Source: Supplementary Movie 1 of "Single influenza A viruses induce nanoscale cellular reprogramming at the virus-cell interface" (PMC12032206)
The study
The authors covalently fix fluorescently labelled, otherwise unmodified influenza A virus particles (strain PR8) to coated glass, let live A549 human lung epithelial cells settle on top, and use super-resolution microscopy to study the contact between virus and plasma membrane. The viruses stay fixed to the glass.

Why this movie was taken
It follows the receptor EGFR in a live cell at one virus position. The cells stably overexpress EGFR tagged with the photoactivatable protein mEos3.2, imaged by single-molecule localization (PALM). Magenta marks the position of the labelled virus particle; the other signal (white/grey, by inference) is the rendered EGFR-mEos3.2 localizations. Localizations are pooled in 6 s bins, so an image is a reconstruction from many detections, not a single snapshot. The virus is shown as a blurred spot, larger than the particle itself. Single panel; printed clock from 0 to 240 s; scale bar 1 µm. Some frames in the file are duplicates.

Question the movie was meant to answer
How are EGFR localizations distributed at and around the virus position, and does this distribution change over time?

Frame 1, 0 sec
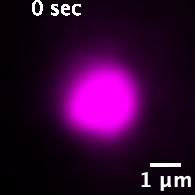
The system is the contact between one influenza A particle and the underside of a living A549 lung epithelial cell. In natural infection, haemagglutinin on the virus binds sialic acids on cell-surface glycans. Each bond is weak, so attachment depends on many at once, while neuraminidase cuts sialic acid and keeps the contact dynamic. EGFR is a glycosylated receptor tyrosine kinase that diffuses in the plasma membrane and pauses in nanoscale clusters. In other work, influenza binding activates EGFR and promotes uptake, with clustering of lipid rafts (PMC2936548). In A549 cells it did so without measurable redistribution of EGFR, apparently through pre-formed clusters (PMC7371231), so strong recruitment need not be expected. Here the particle is covalently held to the glass, so the cell cannot carry it off, and any real change around it should come from receptors moving, being trapped or leaving. EGFR-mEos3.2 localizations pooled over 6 s will show where receptors are detected relative to the virus.

At time zero, the labelled virus marks a single site, about 2 µm wide because of blur and display saturation; a PR8 particle is typically near 0.1 µm. No distinct EGFR localizations appear on or around it. This most likely means that no detections have yet been accumulated or rendered, since mEos3.2 must be photoconverted to be counted, so the frame gives a positional reference and cannot show that the membrane lacks EGFR.

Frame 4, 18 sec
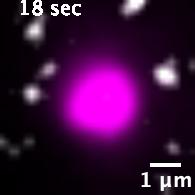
EGFR is now detected in the membrane around the virus, in separate patches about half a micrometre across rather than as an even carpet. No receptors are detected through 12 s, then patches appear all over the field in a single 6 s bin. Such abrupt, field-wide onset fits the start of mEos3.2 photoconversion or rendering better than a wave of receptor arrival, which supports the earlier reading of the empty frames.

The patches probably mark receptors that are slowed or confined, by clustering, cortical actin or clathrin structures, because freely diffusing EGFR would scatter its detections more widely. Repeated blinking of a few mEos3.2 molecules could also build a compact patch.

The brightest patches lie roughly 2 µm or more from the virus centre, too far for direct contact with a particle near 0.1 µm. Only a barely lighter point appears near that centre, and the saturated virus signal could hide weak EGFR detections, so recruitment is not yet shown.

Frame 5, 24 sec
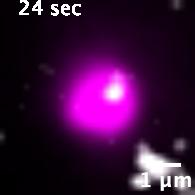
EGFR is now detected within the blurred virus signal, as a compact bright patch roughly 0.5 µm from its centre, close to where only a faint point was seen at 18 s. This is the first strong candidate for receptors held at the virus-membrane contact. Haemagglutinin binding to sialylated EGFR, or to neighbouring glycans, could slow receptors there, but the offset and the blur leave direct contact unproven.

EGFR patches elsewhere also turn over within this bin: most of those seen at 18 s are gone or reduced to faint traces, while a larger, elongated patch appears about 2.5 µm from the virus. That one is too far away to be held by this particle, so dense EGFR patches also form without it. EGFR typically diffuses a micrometre or more in 6 s, so exchange is plausible, but photoconversion, blinking and bleaching of mEos3.2 could produce the same turnover. Repeated detection at the virus would be stronger evidence for trapping.

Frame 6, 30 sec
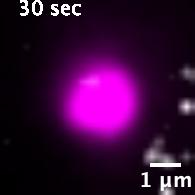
The strong EGFR patch near the virus does not persist into this 6 s bin, so this candidate contact gives no evidence of lasting receptor trapping. Only a faint, elongated group of detections remains within the blurred virus signal, about 0.8 µm from the earlier patch and roughly 0.7 µm from the virus centre. Because the particle cannot move, that shift is hard to reconcile with one receptor cluster held continuously by it. The receptors may have paused briefly and diffused away, as weak, multivalent sialic acid binding would allow, but bleaching or dark states of mEos3.2 could also end detection while EGFR stayed in place.

By contrast, EGFR is detected again about 2.5 µm from the virus, where the elongated patch is weaker and broken into smaller parts. Two consecutive bins there suggest a longer-lived confinement zone, perhaps a clathrin- or actin-associated domain, independent of this particle. New patches at a similar distance show that detections still turn over elsewhere.

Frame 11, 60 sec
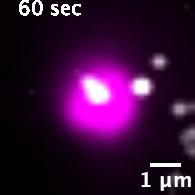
EGFR is again densely detected within the virus signal, so receptors return to this area intermittently rather than accumulating steadily. The new patch is about 1 µm long, centred roughly 0.4 µm from the virus centre, and overlaps the faint 30 s group. Between these bins, detections there were absent or weak, with only a faint point near the centre at 54 s. At 48 s almost no EGFR was detected anywhere, so that gap reflects sparse sampling as much as receptor departure.

Recurrence is what repeated, short-lived capture by multivalent sialic acid contacts would give, but chance visits or mEos3.2 blinking remain possible. An equally bright patch about 1.3 µm away shows that dense detection is not unique to the virus. The narrow streaks beside it at 36 and 54 s could be receptors moving during one bin, though pooling hides their direction. The confinement zone suggested at 30 s is no longer detected, which weakens that reading.

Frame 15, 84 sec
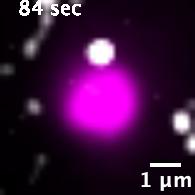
EGFR leaves the virus area, or goes undetected there, within one 6 s bin: the dense 60 s patch is absent at 66 s. Its detected stay was therefore brief, but one empty bin cannot show that a sparsely sampled cluster has left. The receptors about 1.3 µm away are still densely detected in the same place at 66 s, then disappear by 72 s. The longer detected dwell is therefore away from the particle, probably in a clathrin- or actin-confined spot, although repeated blinking of a few mEos3.2 molecules could also sustain it.

EGFR is then barely detected anywhere at 72 and 78 s and reappears across the field at 84 s. A shared lull points to sparse photoconversion or detection rather than coordinated receptor movement. The densest new patch is about 1.6 µm from the virus centre, beyond direct contact, while a chain of detections farther out may trace a moving receptor. Within the virus signal, only a faint trace overlaps the 60 s site: weak support for repeated visits there, but none for steady accumulation.

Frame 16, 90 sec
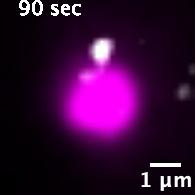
EGFR stays confined just outside the virus area while receptors detected elsewhere turn over. The dense patch about 1.6 µm from the virus centre persists in nearly the same place from 84 s, though smaller and less even, whereas the bright patches farther out and the chain of detections have gone. A dwell spanning two bins suggests local confinement, probably by receptor clustering, actin or a clathrin structure, but repeated blinking of a few mEos3.2 molecules could look the same. This site is too far away for the particle to hold it directly.

A faint curved trail now links this patch to a weaker group of detections within the blurred virus signal, about 0.9 µm from its centre. One or more receptors may have moved between the two sites, but pooling hides the direction, and separate molecules could also form the trail. That group lies off the faint 84 s trace, so stable capture at the virus remains unsupported.

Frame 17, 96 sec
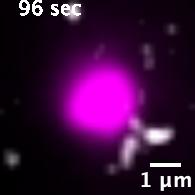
EGFR's dwell just outside the virus area ends: the patch that stayed about 1.6 µm from the virus centre through 84 and 90 s is reduced to a faint streak. The weaker group within the virus signal, and the trail that linked the two, are no longer detected. Confinement there therefore lasted roughly 12 s, unless bleaching or dark states of mEos3.2 ended detection while receptors stayed.

Receptors are now dense on the opposite side of the virus, where none were detected at 90 s. Two elongated patches, about 1.9 and 2.2 µm from the virus centre, nearly meet at a smaller group about 1.3 µm away. Their length, up to 1 µm, suggests receptors moving within membrane corridors, perhaps bounded by cortical actin, though separate molecules pooled over 6 s could draw the same shape. All three lie beyond direct reach of the particle, and no strong patch appears near its centre, so this bin again favours turnover around the virus over capture by it.

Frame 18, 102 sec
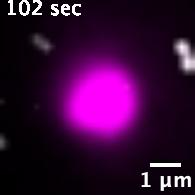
EGFR's dense group just outside the virus area lasts only one 6 s bin: both elongated patches and the smaller group that nearly joined them are gone. Receptors moving away could do this, since free EGFR can cover a micrometre or more in that time, but so could a few mEos3.2 molecules bleaching or going dark together. The loss gives no support for a stable cluster there, and the membrane corridors suggested at 96 s remain unconfirmed.

EGFR is still densely detected about 3 µm from the virus, as a new bent patch, and more weakly about 2.6 µm away on another side, so detection has not failed across the whole field. Around the particle, receptors are almost undetected: only a barely visible point lies within the virus signal, about 0.9 µm from its centre and too far for direct contact. One sparse bin cannot show that EGFR is excluded from this membrane, but it adds no evidence of receptors held or accumulating at the virus.

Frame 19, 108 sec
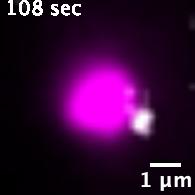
EGFR is now densely detected just outside the virus area, as a compact patch about 1.5 µm from the virus centre where no receptors were detected at 102 s. The distant bent patch and the weaker one on the other side have both gone, so local density changes again within one bin. Receptors paused by clustering, actin or a clathrin structure could build this patch, as could repeated blinking of a few mEos3.2 molecules. The particle is too far away to hold it directly.

Two weaker groups lie within the blurred virus signal, each about 0.9 µm from its centre. One is within roughly 0.2 µm of the barely visible 102 s point, so EGFR may have lingered or returned there. The lower group nearly meets the dense patch, and a faint streak extends from that patch, perhaps from receptors moving nearby, though pooling hides any path. Detection has shifted closer to the virus, but not to its centre, so capture remains unsupported.

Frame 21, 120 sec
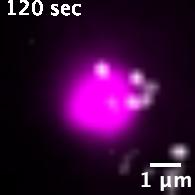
EGFR is detected around the virus again at 120 s, in several separate groups, after being almost undetected there at 114 s, when the dense 108 s patch had gone. The brightest groups lie 1.0 to 1.4 µm from the virus centre, and weaker ones form an arc between two of them. Receptors moving between brief pauses could draw this arc, as could separate molecules pooled over 6 s.

One bright group lies within about 0.2 µm of the lower 108 s group, which suggests that receptors revisit this spot or that mEos3.2 blinks there, though it is still too far out for the particle to hold. A fainter group about 0.4 µm from the centre is a better candidate for contact, but it is weak and needs to recur. Farther away, dense patches at 114 and 120 s lie about 0.6 µm apart, consistent with drift or new detections. EGFR is detected nearer the virus than at 114 s, but this one bin does not establish accumulation.

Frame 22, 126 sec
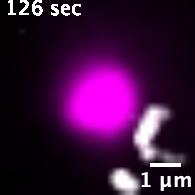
EGFR is no longer detected at the best contact candidate from 120 s, the faint group about 0.4 µm from the virus centre, so it did not recur and probably reflected a brief visit at most. The groups 1.0 to 1.4 µm out and the arc between two of them have also gone, leaving only a barely visible point about 1.1 µm from the centre.

This is not a lull in detection, because EGFR is now very dense nearby, in a bent band whose brightest part is over 1 µm long and lies 1.5 to 2 µm from the virus centre. Receptors moving along a membrane corridor, or several paused in a row, could build it. A faint tail runs from it almost to the distant 120 s patch, so EGFR may have moved between them, in an unknown direction. A second dense patch, about 2.7 µm out, partly overlaps a faint 120 s streak, suggesting continued local presence or a revisit. Both are beyond the particle's reach, so dense EGFR again forms without contact.

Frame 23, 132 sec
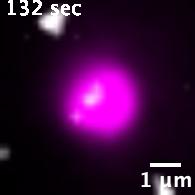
EGFR is detected again close to the virus, while the dense receptor band just outside it at 126 s is gone. The new group, about 0.6 µm long, has its densest part roughly 0.35 µm from the virus centre. Dense or weaker groups lay at a similar distance at 24, 60 and 120 s, so receptors keep visiting this neighbourhood, with empty bins between. Brief sialic acid-mediated pauses at the particle could produce such visits, but so could chance diffusion or mEos3.2 blinking. The offset still exceeds the size of a particle near 0.1 µm, although the saturated, blurred signal makes its true centre uncertain.

The lost band may have dispersed or bleached; nothing links it to the new group, so its receptors need not have moved to the virus. A weaker group about 1 µm out and a denser patch nearly 3 µm away show that EGFR also gathers beyond the particle's reach. Persistence into the next bin would favour trapping.

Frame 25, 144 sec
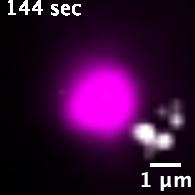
EGFR stays close to the virus for a second 6 s bin, then almost disappears there. At 138 s, weaker detections form two small groups about 0.15 and 0.35 µm from the virus centre, the nearer some 0.4 µm from the densest part of the 132 s group. At 144 s only a barely visible point remains, about 0.15 µm from that nearer group. This is the best co-localization so far and fits a brief, weakening capture through sialic acid. However, the shift also fits different receptors passing through, and mEos3.2 bleaching or dark states could explain the fading.

Beyond the particle's reach, moderate groups 1.1 and 1.4 µm out at 138 s give way to a much denser cluster of patches at 144 s, 1.7 to 2.5 µm from the virus. Receptors could have dispersed there and paused in confined membrane spots, but no continuous path shows it. Detection is therefore working nearby, yet EGFR does not accumulate visibly at the virus.

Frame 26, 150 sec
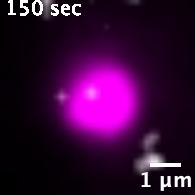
EGFR is detected near the virus again, as a weak compact group about 0.4 µm from its centre, but this does not extend the capture suggested at 138 s. The group lies roughly 0.5 µm from the faint point left at 144 s, and that point is gone. A single cluster held by an immobile particle should not shift this far, so brief visits by different receptors fit better, although sparse mEos3.2 detection could hide a steadier population. A second weak spot about 1.3 µm out lies within 0.15 µm of a barely visible 144 s point, so EGFR lingers or blinks as readily beyond the particle's reach.

The dense cluster outside the virus area has thinned to a weak streak about 2.1 µm out and a brighter patch near 2.6 µm, where only a faint tail lay before. Some receptors may have moved outward along that tail, but bleaching plus new detections could produce the same change.

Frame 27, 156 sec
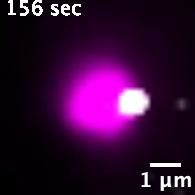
EGFR is now detected at very high density at the edge of the virus signal, in a rounded, saturated patch nearly 1 µm across where none was detected at 150 s. It is somewhat larger than the round, saturated patches at 66 and 84 s, and unlike the streaks that moving receptors could draw, so it probably reports one or more nearly immobile receptors detected many times. A nanocluster, clathrin structure or endocytic vesicle could confine them, but a single long-lived or blinking mEos3.2 molecule could produce the same patch, so its intensity does not count receptors. Its centre lies about 1 µm from the virus centre and its inner edge about 0.5 µm, which makes direct holding by the particle unlikely.

The weak group near the virus and the patches farther out have gone, leaving a faint spot about 2.5 µm away. The 150 s visit therefore was not detected again, and this strong local confinement could precede capture only if it persists or shifts inward.

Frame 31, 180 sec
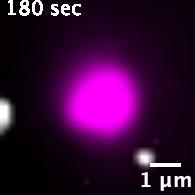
EGFR remained confined at the edge of the virus signal for four consecutive bins, roughly 24 s, and then went undetected at 180 s. This is the longest dwell so far: the saturated patch from 156 s stayed within about 0.1 µm through 174 s while detections elsewhere turned over. That steadiness argues against free diffusion and fits receptors in a stable nanocluster or clathrin structure. However, the patch never shifted inward from about 1 µm off the virus centre, so it did not become a capture at the particle.

Its abrupt loss could mean release, internalization or bleaching of one or a few mEos3.2 molecules; saturation would hide a gradual decline. A stuck fluorescent impurity could also look like this.

Closer to the particle, an elongated EGFR group about 0.4 µm from its centre lasted only the 168 s bin, another brief visit. At 180 s dense EGFR is seen only 2.3 and 3.2 µm away, and nothing shows that those receptors came from the lost patch.

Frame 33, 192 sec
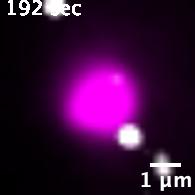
EGFR again gathers just outside the virus area, but in a different place in each bin. Both dense 180 s patches are gone by 186 s, when compact groups lie about 1.5 and 2.5 µm from the virus centre. By 192 s those groups are lost too, and a saturated round patch sits about 1.5 µm out on another side of the particle. That patch is about 0.8 µm from the nearer 180 s patch, with nothing detected at either site between, so continuous inward movement is not shown. Its compactness fits a newly confined receptor or cluster, or one mEos3.2 molecule detected many times.

Inside the virus signal, EGFR appears only as a faint spot about 0.8 µm from the centre. It is roughly 0.65 µm inward of the nearer 186 s group, a step diffusion could cover, but the bins do not link the two as one receptor. Dense EGFR about 2.8 and 3.4 µm away shows detection is working, so these bins add no evidence of capture at the particle.

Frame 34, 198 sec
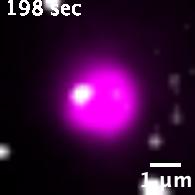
EGFR is densely detected inside the virus signal again, in a compact patch about 0.6 µm across where nothing was seen at 192 s. Its centre lies roughly 0.65 µm from the virus centre, so a particle near 0.1 µm probably does not hold it directly. Receptors paused in a nanocluster or clathrin structure could build it, as could one mEos3.2 molecule detected many times. On the particle's other side, a faint spot about 0.5 µm from the centre lies some 0.5 µm from the 192 s spot, a shift that argues against one cluster held in place.

The saturated patch just outside the virus is gone after one bin. A weaker group about 0.8 µm away from its site, farther from the virus, could be a receptor released from it, but no track joins them. By contrast, EGFR about 3.5 µm away stays within roughly 0.2 µm of its 192 s site, so the clearest persistence is again beyond the particle's reach. Capture would need the new patch to persist.

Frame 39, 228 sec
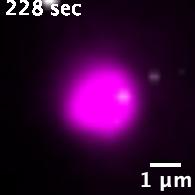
EGFR is detected inside the virus signal again at 228 s, after four bins with none visible there. The dense 198 s patch is gone by 204 s, so it fails the persistence test for capture. The new, weaker group lies about 0.7 µm from the virus centre, too far for the particle to hold directly. It is within roughly 0.2 µm of the faint 198 s spot, so receptors may revisit a confining spot there, or one mEos3.2 molecule may have returned from a dark state.

The gap is partly sparse sampling, since almost nothing is detected anywhere at 216 s. However, EGFR is dense elsewhere at 204 and 222 s, so detection had not failed throughout. About 3.6 µm away, a dense patch stays in place from 198 to 204 s and reappears there at 228 s, possibly a longer-lived membrane domain or a blinking molecule. Recurrence is therefore not specific to the virus, and EGFR still shows no accumulation there.

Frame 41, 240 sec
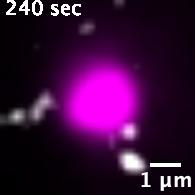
At 240 s, EGFR is gathered around the virus, not at it. The group inside the virus signal at 228 s is gone by 234 s, so this visit was not detected again. At 240 s no receptors are detected inside the core of the signal, while new groups appear around it: a compact one about 1.3 µm from the virus centre, a much denser one about 2.2 µm out, and a chain from about 1.8 µm outward on another side. Receptors moving and pausing along the membrane could draw that chain, but pooling cannot show direction or identity. A fainter group shifts from about 1.8 to 2.4 µm out between bins, possibly one receptor drifting away.

Over these 240 s, EGFR visits the virus area intermittently, and its longest dwell near the virus, from 156 to 174 s, lay about 1 µm off-centre. Local turnover is fast, without visible progressive accumulation, although detections were few across the field from 204 to 234 s, so a late gain would be easy to miss. Brief sialic acid-mediated captures remain possible, since sparse mEos3.2 sampling and the saturated virus signal could hide them.

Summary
Influenza A normally attaches through many weak haemagglutinin–sialic acid bonds. Here the particle is fixed to the glass, so only the cell's receptors can come and go. From 18 s, EGFR-mEos3.2 appears in discrete patches whose positions mostly change between 6 s bins, as expected for receptors that diffuse and pause, although photoconversion, blinking and bleaching also contribute. EGFR is detected within roughly 0.5 µm of the virus centre at 24, 54, 60, 120, 132–138, 150 and 168 s, and more faintly at 198 s. The closest clear groups, about 0.15–0.2 µm away, appear at 54 and 138 s. The longest dwell near the virus, 156–174 s, lies about 1 µm off-centre, probably at a confining membrane structure. At 240 s receptors surround the virus signal. The printed clock then runs on to 282 s: a compact patch appears about 1.1 µm out at 252 s and is replaced by a weak group nearby at 258 s, none is detected anywhere at 270–276 s, and new groups appear 0.9–1.4 µm from the centre at 282 s. Detection is also sparse at 48, 72–78 and 216 s. Brief capture by the virus is possible but not shown.

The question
The movie answers this partly. EGFR is unevenly distributed in small patches that return to the virus area and leave it again; 24, 60, 132–138 and 168 s show the nearest strong visits. This fits exchange of receptors between the contact and the rest of the membrane. Pooled over the movie, the EGFR signal is about three times as dense within 1.5 µm of the virus as at 2–3 µm, and still about twice as dense without the 156–174 s bins. Within 0.5 µm the excess rests on a few bins, 60 s alone giving about 40% of it, and roughly one in ten other areas of that size match it, so enrichment at the particle itself is not established. In the companion recording of a virus site, no other area of the field held as much EGFR signal as the 1 µm around the virus, so this one site should not be read as showing no enrichment.

The distribution clearly changes over seconds, but without progressive accumulation. Detections become scarcer across the field after about 200 s, so a late gain could be missed. Empty bins do not prove departure: in A549 cells without virus, EGFR-mEos3.2 clusters lasted 140 s on average, a lower limit (PMC7371231). The blurred, saturated virus signal leaves the true centre uncertain by perhaps 0.1–0.2 µm and may hide weak detections. Single mEos3.2 molecules blink over seconds and are detected repeatedly (PMC7536177), so receptors cannot be counted.

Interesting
1. EGFR returns to one spot about 1 µm from the virus: a group at 120 s coincides with the patch at 156–174 s, and a weaker group lay nearby at 108 s. This could be a clathrin structure or stable nanodomain. I am fairly sure of the recurrence, but not of its cause; a blinking molecule or impurity is possible. Imaging AP2 alongside EGFR, with mEos3.2 blinking calibration, would test this.

2. EGFR visits near the virus are short and shift position, which could reflect weak binding repeatedly broken, partly by neuraminidase. My confidence is low, since chance diffusion and sparse sampling fit too. Tracking dwell times at virus and virus-free positions, with sialidase treatment of cells or a neuraminidase inhibitor, would separate these.

3. EGFR detections sometimes form chains or bands, at 84, 126 and 240 s, perhaps from receptors travelling along actin-bounded corridors. Confidence is low because pooling hides identity. Single-molecule tracking with labelled actin, before and after latrunculin, would test it.

